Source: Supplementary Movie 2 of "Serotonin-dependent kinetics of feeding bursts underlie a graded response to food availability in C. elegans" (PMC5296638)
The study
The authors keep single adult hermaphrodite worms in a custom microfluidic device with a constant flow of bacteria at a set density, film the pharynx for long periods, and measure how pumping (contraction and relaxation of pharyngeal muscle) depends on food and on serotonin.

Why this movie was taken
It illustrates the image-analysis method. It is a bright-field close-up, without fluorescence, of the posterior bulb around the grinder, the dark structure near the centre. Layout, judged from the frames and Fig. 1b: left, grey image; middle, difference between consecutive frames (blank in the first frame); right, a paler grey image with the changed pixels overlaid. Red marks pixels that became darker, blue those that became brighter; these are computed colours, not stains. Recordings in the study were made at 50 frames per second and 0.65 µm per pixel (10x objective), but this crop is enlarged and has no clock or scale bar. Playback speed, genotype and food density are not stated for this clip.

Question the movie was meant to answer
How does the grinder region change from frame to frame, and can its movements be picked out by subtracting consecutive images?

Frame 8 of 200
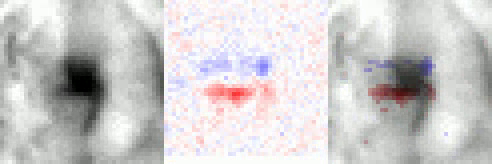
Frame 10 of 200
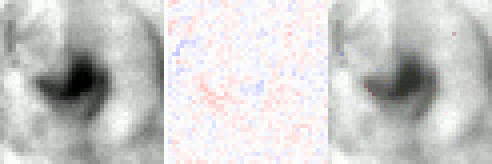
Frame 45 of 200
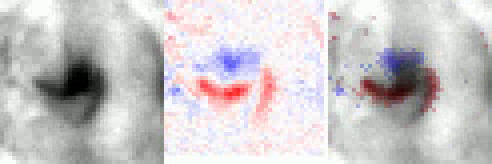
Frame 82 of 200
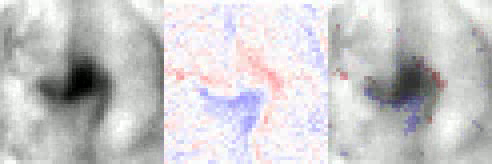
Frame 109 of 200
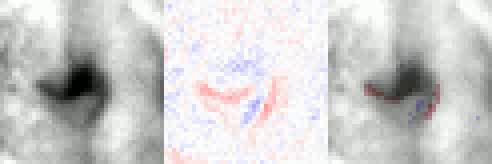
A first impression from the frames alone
Grinder plates take different routes forward and backward: the stroke is a loop, not a reversed path. Seen: on the way forward (frames 57, 120, 148, 176) the square core comes with a straight stem and, until late, a low side arm. On the way back (frames 8, 35, 97, 143, 171) it comes with a stem bowed to one side and a side arm that is short or absent. The stem changes early in both directions: it straightens at forward onset (3, 12, 57, 120, 194) and bows at backward onset (6, 114, 160, 179, 188). This weakens the notes' claim that the square core cannot show direction, and on this basis the straight stem and low side arm at frame 167 read as forward. Known: in slow viscous flow a motion that exactly retraces itself gives little net transport. Inference: unequal loading of pm6 and pm7, or rotation combined with translation, makes the stroke non-reciprocal, which could help drag food backward while crushing it. Two rotations out of phase, seen obliquely, could give the same loop.

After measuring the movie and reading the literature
A worm's food grinder moves in a loop
In the two films of this paper, the dark line behind a feeding worm's food grinder usually shifts slightly before the grinding plates do, both when the muscle contracts and when it relaxes, so the grinder passes through different shapes going backward and forward.

What cannot be settled comes first. Each film gives one view, at a frame rate slower than the lag, with no labelled muscle or followed food particle. Cause and function are untested, and the two films may show one worm.

During a pump, contraction swings the grinder plates backward and relaxation returns them forward. The first reader claimed that the return does not retrace the outward path. The pixels agree. With each frame aligned on the dark core, the main shape component swings every nine frames, and a second traces a loop against it with one sign in 20 of 20 cycles. At the same stage of the swing, the line behind the grinder lies about 0.6-0.7 pixel further to one side going backward, in 19 of 19 or 19 of 20 cycles; near the posterior extreme the difference fades to 11 of 19. The arm is lower going forward in 17 of 20. 'Bowed' is less safe than 'shifted': my bow index was inconsistent. A classifier names direction in 84 of 85 unseen stills and calls frame 167 forward.

In the paper's other film the stem loop has the same sign in 51 of 52 cycles, but the arm difference does not repeat.

The stem moves first: 17 of 17 contractions and 16 of 17 relaxations in the main movie, 40 of 52 and 46 of 52 in the other. Delaying it by 0.2-0.3 frame cancels the average loop. Against a simple picture, the right shoulder of the grinder shows almost no lag from the stem.

Could the whole bulb be moving sideways? In Movie 1 the surrounding tissue does not shift with direction (p=0.94), and the core stays put relative to it, while the stem shifts by 0.6-1.3 pixels. Two results cut the other way: the bulb's movement along its axis also loops, and in the main movie the background shifts sideways by 0.23 pixel (p=0.035). A pure twist about the long axis remains possible.

A grey lens beside the line suggests, as inference, a lumen that opens before the plates turn and closes before they return. The idea that this drags food backward was not tested.

The source paper uses the movies only to detect pumps and their direction; supplementary pages 1-2 show no grinder shape. The nearest paper opened reports ordered timing between pharyngeal compartments; a lag within the grinder region is what is left as new. Three likely papers could not be opened. I score it a real, repeatable, modest new case of a known kind.

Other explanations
1. Alignment/tracking artefact (0.05): stem difference present without alignment (21.33 vs 20.75 px; core differs 0.15 px) and relative to bulb tissue in Movie 1.
2. Motion blur or sampling (0.05): blur does not put the stem on a direction-dependent side; the sign persists with alternate frames dropped. Exposure time is unknown.
3. Twist of the bulb out of phase with the plates, seen obliquely (0.2): a sideways shift of the whole bulb is not seen in Movie 1 but a small one is in the main movie. A twist about the long axis with no sideways shift is not excluded; only one view per film.
4. Axial movement of the whole bulb out of phase with grinder shape (part of the answer): seen in Movie 1. It cannot by itself shift the stem sideways relative to bulb and core.
5. Two out-of-phase rotations (first reader's alternative): not separable from a lag in one projection.
6. Unequal pm6/pm7 loading: untested.
7. Helps drag food backward: untested.

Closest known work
Nearest opened: PMC4791602 (passages): parts of the pharynx (corpus tip, corpus, isthmus) relax in order within one pump, as needed for transport. Same: within-pump lags. Left as new: a lag inside the grinder region, seen as a direction-dependent shape.
PMC5296638 (source; passages): same movies; no path.
PMC7239488 (passages): contraction rotates three interconnecting plates attached to pm6 and pm7; no direction-dependent path in the passages returned.
PMC13399524 PumpKin (passages): tracks grinder position and notes shape changes; no loop in the passages returned.
PMC12002347 (passages): plateau potentials.
PMC8331187 (abstract only): subcellular pm3 contraction in spitting.
Could not be opened: PMC3951750, PMC2799755, PMC4781600, likely pharyngeal transport/feeding papers by recall; any could already describe this.

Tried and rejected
Bulb-registered core-height bins in the main movie: registration drifted (up to 20 px late), eight frames excluded, little stem difference seen. Bow index: inconsistent or opposite sign. PC2: mostly the arch of a one-dimensional path. Upper-stem cross-correlation: lag 2.6 frames at peak r=0.22, uninformative; stem versus right shoulder: lag near zero. Pump-by-pump matching of the two films: best r 0.83-0.84 at several offsets, so whether they are one recording is undecided. Arm-height difference: not repeated in Movie 1.

